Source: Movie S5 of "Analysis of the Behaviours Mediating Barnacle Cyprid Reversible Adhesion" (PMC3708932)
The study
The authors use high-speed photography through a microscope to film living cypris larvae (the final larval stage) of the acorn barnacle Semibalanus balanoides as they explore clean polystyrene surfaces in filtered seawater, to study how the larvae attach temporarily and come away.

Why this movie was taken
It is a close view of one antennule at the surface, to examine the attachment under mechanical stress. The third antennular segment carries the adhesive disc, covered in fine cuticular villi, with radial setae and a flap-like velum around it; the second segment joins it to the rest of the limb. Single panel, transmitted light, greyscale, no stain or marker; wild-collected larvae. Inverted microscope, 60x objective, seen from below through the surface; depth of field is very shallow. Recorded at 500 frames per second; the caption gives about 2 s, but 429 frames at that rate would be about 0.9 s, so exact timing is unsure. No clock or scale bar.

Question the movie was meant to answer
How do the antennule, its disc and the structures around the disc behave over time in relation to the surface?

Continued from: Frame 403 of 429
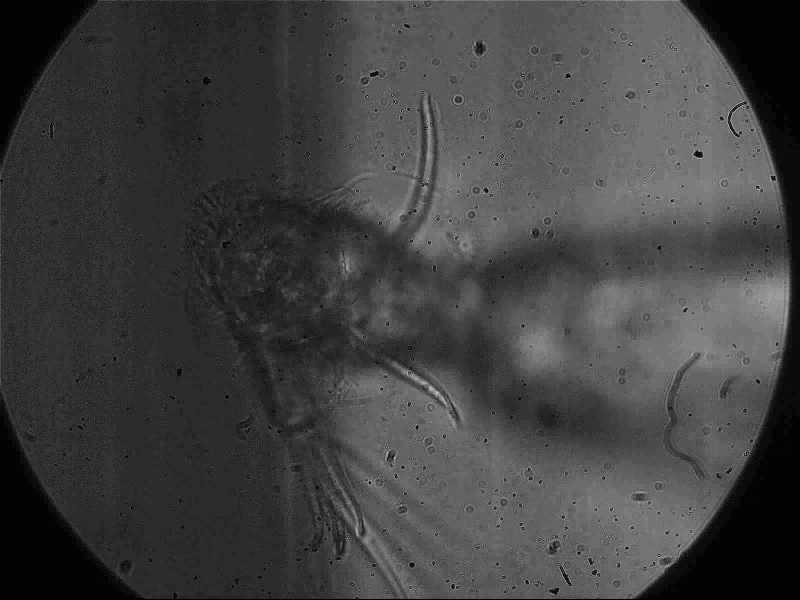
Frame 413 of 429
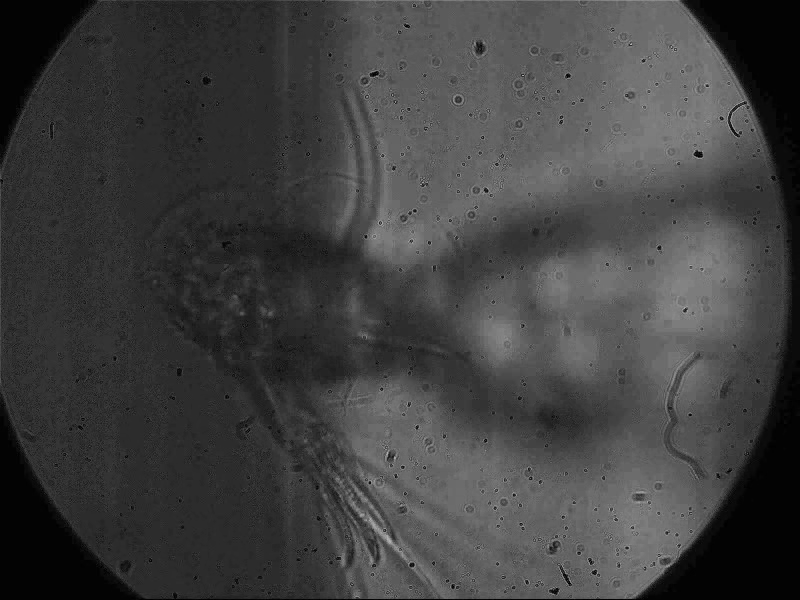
The disc end gives way for the first time, probably a release by twisting and peeling rather than a straight pull. Until about frame 410 the rim holds while the second segment swings further from the fourth segment's side. The joint leads: it starts moving toward the disc at frame 410, about one frame before the rim follows. A faint, smooth curve, probably the velum, appears outside the rim at frame 411 and is clear by frame 412. By frame 413, about 4 ms after the rim starts to move at 500 frames per second, the disc end has shifted outward and toward the fourth segment's side.

The long seta near the joint swings toward the disc end, and its hooked partner blurs, so the third segment has rotated, translated and probably lifted from the focal plane. The tufted disc face changes with it, perhaps exposing villi or radial setae. The disc moves away from the second segment's former position rather than recoiling toward it, and the joint moves with it, so a limb advancing from behind, perhaps with twist stored in the cuticle, probably drives the motion. A slip without full detachment remains possible. The fourth segment swings slightly toward the second, mostly carried by this rotation.

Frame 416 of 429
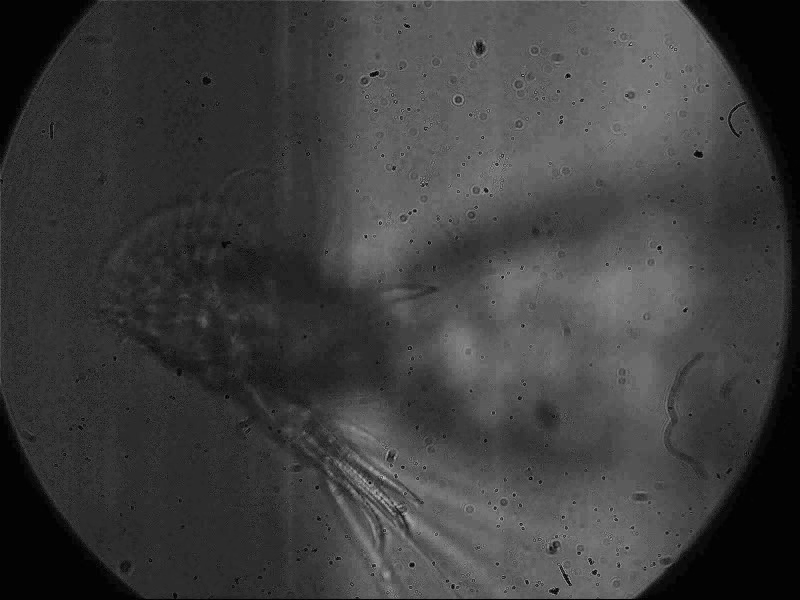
The disc is now almost certainly free: over about 6 ms at 500 frames per second, the disc end keeps travelling outward and toward the fourth segment's side, which strengthens the case for detachment over a brief slip. It advances by similar steps through frame 415 and a shorter one at frame 416. The joint end of the second segment travels as far as the disc or slightly further, fastest around frame 415. A disc flung forward by its own stored twist would outrun the joint, so limb extension or body movement probably carries most of this motion.

The third segment also rolls. The long seta near the joint fades and is gone by frame 416, probably carried out of focus, while its hooked partner swings across the joint toward the opposite flank. The fine seta at the rim travels with the disc. Without the earlier creasing, the disc margin rounds into a smooth arc, probably the velum springing back, around a more regular array of dots that may be villi or the bases of radial setae. Any adhesive residue on the surface is unresolved. The fourth segment swings toward the second, mostly carried by this rotation.

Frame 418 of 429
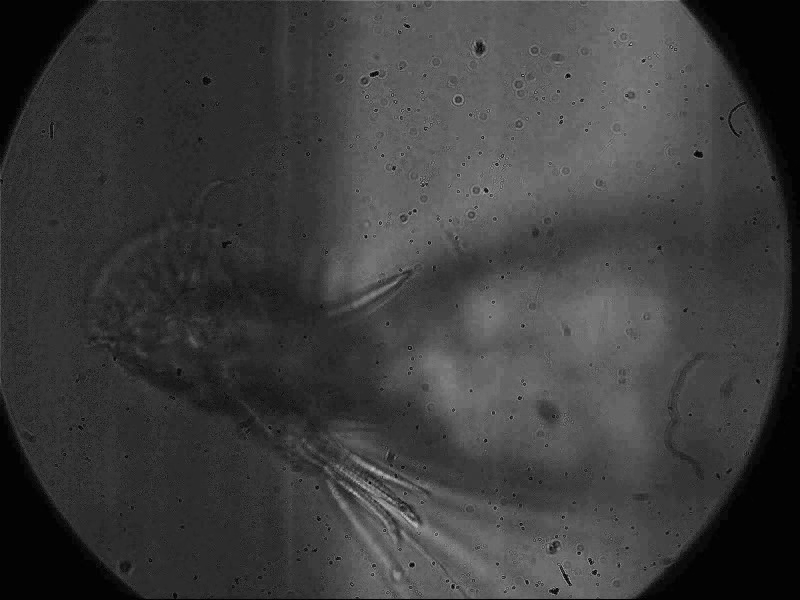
The freed antennule keeps moving as a unit, which points to muscle or body movement rather than elastic recoil at the disc. Over about 4 ms at 500 frames per second, the disc end travels further outward and toward the fourth segment's side, now more sideways than outward. The joint and second segment go with it and slightly further, and both slow a little at frame 418.

The third segment keeps rolling: the hooked seta swings clear on the flank opposite the fourth segment and becomes long and sharp, pointing back along the second segment. The disc's smooth arc, probably the velum, keeps its shape, while the dot array inside becomes streakier, as villi or radial setae might look when tilted. The fine rim seta still rides with the disc, and its tip curls more, possibly through drag. The fourth segment moves less than the limb, with its setae spreading slightly, so I see no new flick.

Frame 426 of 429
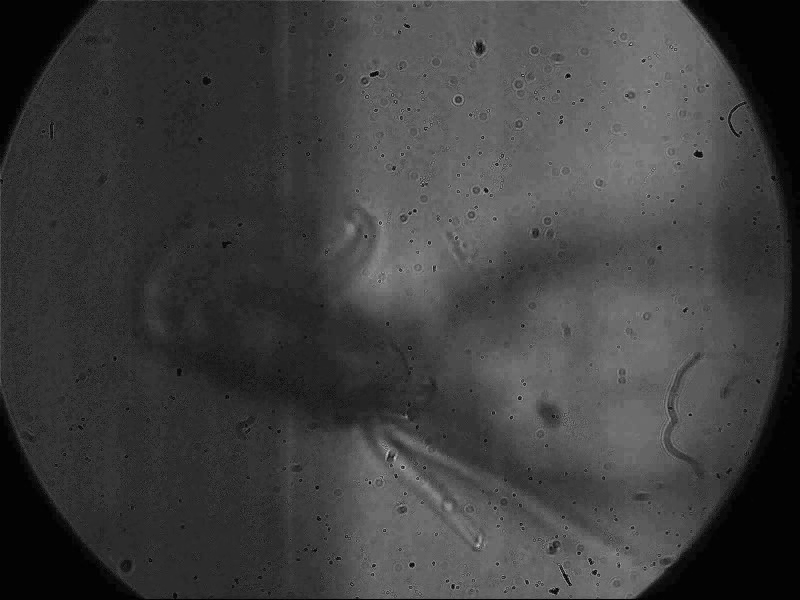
The larva now lifts and withdraws the freed antennule, the recovery part of a step. The disc end's outward travel almost stops at frames 419–420 and has reversed by frame 421. By frame 426 it has moved back toward the second segment, fastest at frames 422–423, about 10 ms after the turn at 500 frames per second. The second segment draws back at much the same speed, and also starts to return away from the fourth segment's side. The dot array fades by frame 422, leaving only a soft arc, probably the velum or disc margin, so the disc has probably risen out of the shallow focal plane. This makes full detachment much more secure than a slip. Disc and second segment reversing together suggests muscle pulling the limb in, although whole-body movement would look similar.

The hooked seta swings away from the second segment, curls and blurs, as expected if the segment rolls and water bends a flexible hair. The fourth segment's setae close from a fan into a narrower bundle, and fine curled tips appear over the joint by frame 425, so it has probably folded in or tilted as well. No adhesive left behind is resolved.

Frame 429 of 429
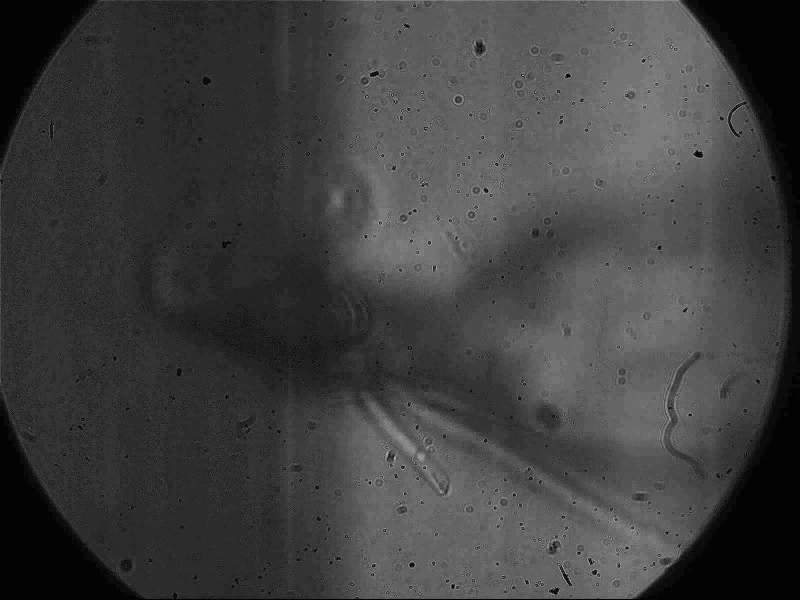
The larva keeps lifting and drawing in the freed antennule, and now carries it mainly sideways, away from the fourth segment's side. This continues the return that undoes the sideways travel of the release, fastest in the first 2 ms of about 6 ms at 500 frames per second. The second segment and the third segment's lower flank shift together, so muscle or whole-body movement is more likely than recoil at the disc. The disc margin's arc shrinks to a faint trace and the hooked seta blurs into a spot, as expected if the limb is leaving the shallow focal plane.

The fourth segment comes along, fastest at first and then slowing. Its stout setae look shorter, probably because they tilt out of the plane, while the fine curled tips over the joint move further toward the disc end, so some rolling or folding continues.

The movie ends before any re-attachment. Overall, the disc held through repeated pulling and twisting, then came away within a few frames; any adhesive left behind is unresolved.

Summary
The cyprid walks and tests surfaces on its antennules. In cyprids generally, a proteinaceous secretion on the villus-covered disc provides temporary hold, and muscle loads the limb until the disc comes away. Here, assuming 500 frames per second, the disc end stays almost in place for about 0.82 s (to about frame 410) while the larva works the limb around it; if the caption's 2 s is right, all times are about 2.3 times longer. An early shift toward the fourth segment's side, mostly by frame 25, reverses after about frame 70. The second segment and the long seta then turn far round the disc, with a near-hold around 0.43 s (frame 214) and a slight easing near 0.73–0.75 s (frames 367–376). The third segment jerks briefly at frames 111–117 and steps again at 280–284, with the nearby rim setae shifting, but the disc holds. The margin creases and frays under load. The fourth segment flicks repeatedly throughout. After harder twisting, the disc end gives way at frames 411–413. It moves outward together with the joint, rolls, reverses by frame 421 and leaves focus by 429 (0.86 s), probably lifted by muscle or body movement. No re-attachment is shown.

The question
The movie answers this partly. It shows clearly that the limb pivots and twists over a nearly stationary disc end (frames 1–410), and that release takes only a few frames (411–416), followed by withdrawal (421–429). The surrounding structures respond too: the margin is smooth early, ragged by 159, rounder by 342, somewhat flattened by 398, and a smooth arc, probably the velum, after release. The fourth segment moves freely throughout. Twisting with peeling is the likeliest release mode, but the contact area and any peeling front are unresolved. Force and adhesive residue are not visible. Velum, radial setae and villi cannot be confidently separated while the disc is attached, and shallow focus can mimic tilt or lifting.

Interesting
The long seta turns through roughly a right angle between frames 1 and 403, and the hooked seta on the other flank swings with it, while the disc end stays put. If both sit on the third segment, that segment rotates over its own disc. The disc may have a compliant, swivel-like mounting, the adhesive may creep in rotation, or the larva may be rolling its disc, a behaviour the authors film in a companion movie. I am confident of the turning, not the mechanism. Tracking villi by interference reflection microscopy would show whether the disc face itself rotates.

The fourth segment flicks several times during attachment, some strokes taking under 20 ms. It may keep sampling water while the limb is anchored. The independent motion is clear; the function is inferred. Flow tracking with tracer particles, with and without settlement cues, could test it.

Twice, at frames 111–117 and 280–284, the third segment jumps within about 8–12 ms while the disc end holds. The margin may slip or peel locally and re-seat long before final release, so failure may be stepwise. I am moderately unsure, because a muscle twitch or tilt could look the same. Simultaneous side and bottom views with force measurement would separate these.

